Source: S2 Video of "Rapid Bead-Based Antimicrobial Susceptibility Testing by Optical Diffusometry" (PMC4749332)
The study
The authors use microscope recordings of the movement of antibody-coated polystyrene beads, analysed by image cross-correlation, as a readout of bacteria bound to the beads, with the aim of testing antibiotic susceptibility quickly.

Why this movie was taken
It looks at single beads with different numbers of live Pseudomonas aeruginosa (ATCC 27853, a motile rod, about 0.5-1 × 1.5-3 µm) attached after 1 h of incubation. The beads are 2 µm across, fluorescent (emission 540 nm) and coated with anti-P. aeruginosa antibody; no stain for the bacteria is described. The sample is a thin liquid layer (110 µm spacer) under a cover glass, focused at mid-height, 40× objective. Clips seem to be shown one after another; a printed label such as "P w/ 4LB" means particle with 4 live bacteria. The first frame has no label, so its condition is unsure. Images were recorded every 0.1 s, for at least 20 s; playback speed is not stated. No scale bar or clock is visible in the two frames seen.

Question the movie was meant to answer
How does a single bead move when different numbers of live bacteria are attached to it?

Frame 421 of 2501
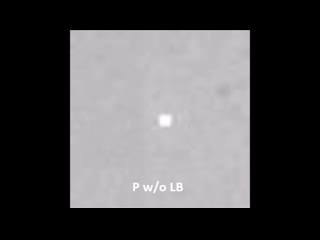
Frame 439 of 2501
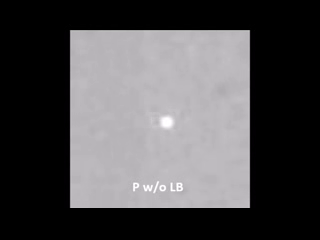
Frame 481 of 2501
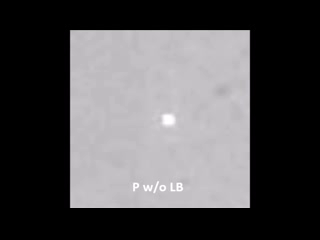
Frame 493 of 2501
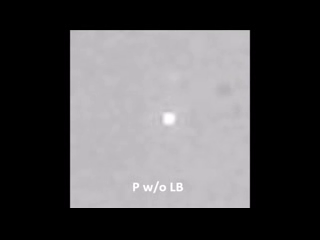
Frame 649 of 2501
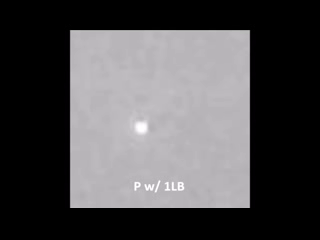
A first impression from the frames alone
One attached cell moves the bead forward and back over nearly the same arc, like a rigid low-Reynolds-number swimmer whose motor switches sign. Seen (notes 12-13): the bead turns by about 160 degrees twice, near frames 555 and 683, and each time goes back along its own arc to within a fraction of a bead diameter, with the sense of curvature flipping as well. Established: without inertia, reversing a body-fixed force and torque retraces the path, and P. aeruginosa runs and reverses with one polar flagellum. Inference: each turn is a single motor switch read out through a 2 µm load, so the bead could serve as a reporter of motor switching in one captured cell, not only of drag. The small mismatch between outward and return arcs could measure rotational noise or a difference between push and pull.

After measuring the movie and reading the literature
Captured bacterium backs its bead along its path
One bead with a single live Pseudomonas cell stuck to it reversed twice and travelled back close to its own curved path, while the dark spot taken to be the cell stayed on the same side, so the pair backed up as a unit instead of turning round.

First, what could not be tested: no flagellum is visible, there is no switching mutant and no passive neighbour in the crop, and there is only one live one-cell bead. The motor switch is therefore inferred, and the claim covers this bead only.

Pseudomonas aeruginosa has one polar flagellum and changes direction mainly by switching its motor. Free cells back up along their paths (PMC4817248). Does a cell captured on a 2 µm bead do so, and does the bead show it?

In 2 of 2 clear turns it does. The bead reverses near frame 558 and returns within 0.8 px on average, and again near 684 within 3.4 px on average (6.5 at worst), against an apparent width of 12 px. Curvature keeps its size and flips sign. That flip is strongly tested only at the second turn (-0.0431 then +0.0433 per px; a mirrored return misses by 9.4 px). Retracing there is approximate: rotating the return by -20° fits slightly better.

The deciding evidence is a dark spot beside the bead, most likely the cell. It lies ahead in 61 of 61 visible forward frames and behind in 14 of 14 visible reverse frames (averages). So velocity flips and the body does not, which speaks against a U-turn. Spot direction has no such tie to motion in the 2- and 3-cell clips. Mirrored playback was rejected, and dead-cell beads in S3 show no persistence.

Results against a perfect rewind: spot angles are not time-symmetric at the first turn, spot-based rotation rates look faster in reverse (few, noisy points), and the spot disappears while the bead brightens at the second turn, so part of it is out of plane. A kink at 591-603 does not retrace and is near noise.

Best explanation: a rigid pair (0.95) reversed by its motor (0.85). Filament wrapping or a slipping bond is not excluded. The bend may come from off-axis attachment or a wall; push and pull cannot be assigned.

One lead: the pair is about 25% faster with the cell behind. Both reverse runs (4.69, 3.94 px per step) exceed all three forward spans (3.07-3.41), also after brightness matching. Free cells are reported equally fast. This is one bead.

The source paper mentions circling, rolling and spiralling but, in what I read, not reversal or retracing; Figs 1, 3, 4, 6 and S2 Fig plot no trajectory. This is a clear new case of a known behaviour. Raw 10 Hz tracks of many one-cell beads and a non-switching mutant would settle it.

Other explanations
1. FLOW OR STAGE MOTION back and forth: about 0.03. For: no passive neighbour in the crop, so it cannot be directly excluded. Against: body axis and curvature rewind with a fixed offset to velocity; the authors report no uniform flow.
2. U-TURN: about 0.02. Against: the spot does not swap ends (61/61 ahead, 14/14 behind). Some doubt at C, where the spot is hidden during the turn itself.
3. MIRRORED PLAYBACK: about 0.01. Against: a check.
4. CHANCE in a diffusing bead: about 0.01. Against: MSD grows 61-fold for a 10-fold lag, against 8-fold with no cell.
5. REVERSAL WITHOUT A SIMPLE MOTOR SWITCH (filament wrapping, loose bond realigning): about 0.08. Not excluded; no filament seen, and the speed difference between states would be compatible with it.
6. WALL-INDUCED CIRCLING concerns only the bend, not the reversal: push and pull circle oppositely near glass in H. pylori (PMC7834020); focus was said to be mid-gap.

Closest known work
NEAREST: PMC4817248 (opened): free P. aeruginosa 'swims in time-reversible, back-and-forth trajectories', reversal 166±15°, no body reorientation, pauses, same speed both ways. Same behaviour. Left as new: it is seen with a 2 µm captured load, with an arc that flips curvature, in one bead; and a possible speed difference.
PMC3909247 (opened): free P. aeruginosa hairpin reversals and helices; near-180° turns rare. No bead.
PMC5604384 (opened): beads driven by attached bacteria, near-constant body-fixed force and torque give helices. Same mechanics; run-tumble, not run-reverse.
PMC7834020 (opened): H. pylori retrace, circle oppositely near glass, and have two speeds. Free cells.
PMC3072974 (opened): motor states of polar-flagellated Vibrio read from a trapped cell body. Same reporter idea, different method.
PMC11633141 (opened): P. aeruginosa motor speed by optical trap or by bead on filament stub; not a bead on the body.
PMC8478464 and PMC7820011: seen in search only, not opened.

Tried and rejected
Ping-pong playback: first test failed on a missing frame, second was dominated by the border (0.99 everywhere), masked test was negative. Kink at 591-603 as a third retrace: rejected, near noise and the spot stays behind. Spot-only body-rotation rates in reverse runs (-83 and -65 °/s against +32 to +37 forward, residuals 10-15°): these disagree with equal and opposite rotation, but rest on 6 and 9 noisy points; path curvature was used instead and this is stated as a conflict. Exact retracing at C: narrowed to approximate, because a -20° rotation fits better. S5 persistence scores: nearly motionless tracks. Step-wise p values (0.003, 0.04) treat dependent steps as independent, so they are not relied on. Conversion to µm only approximate. Literature search covered open PMC only.

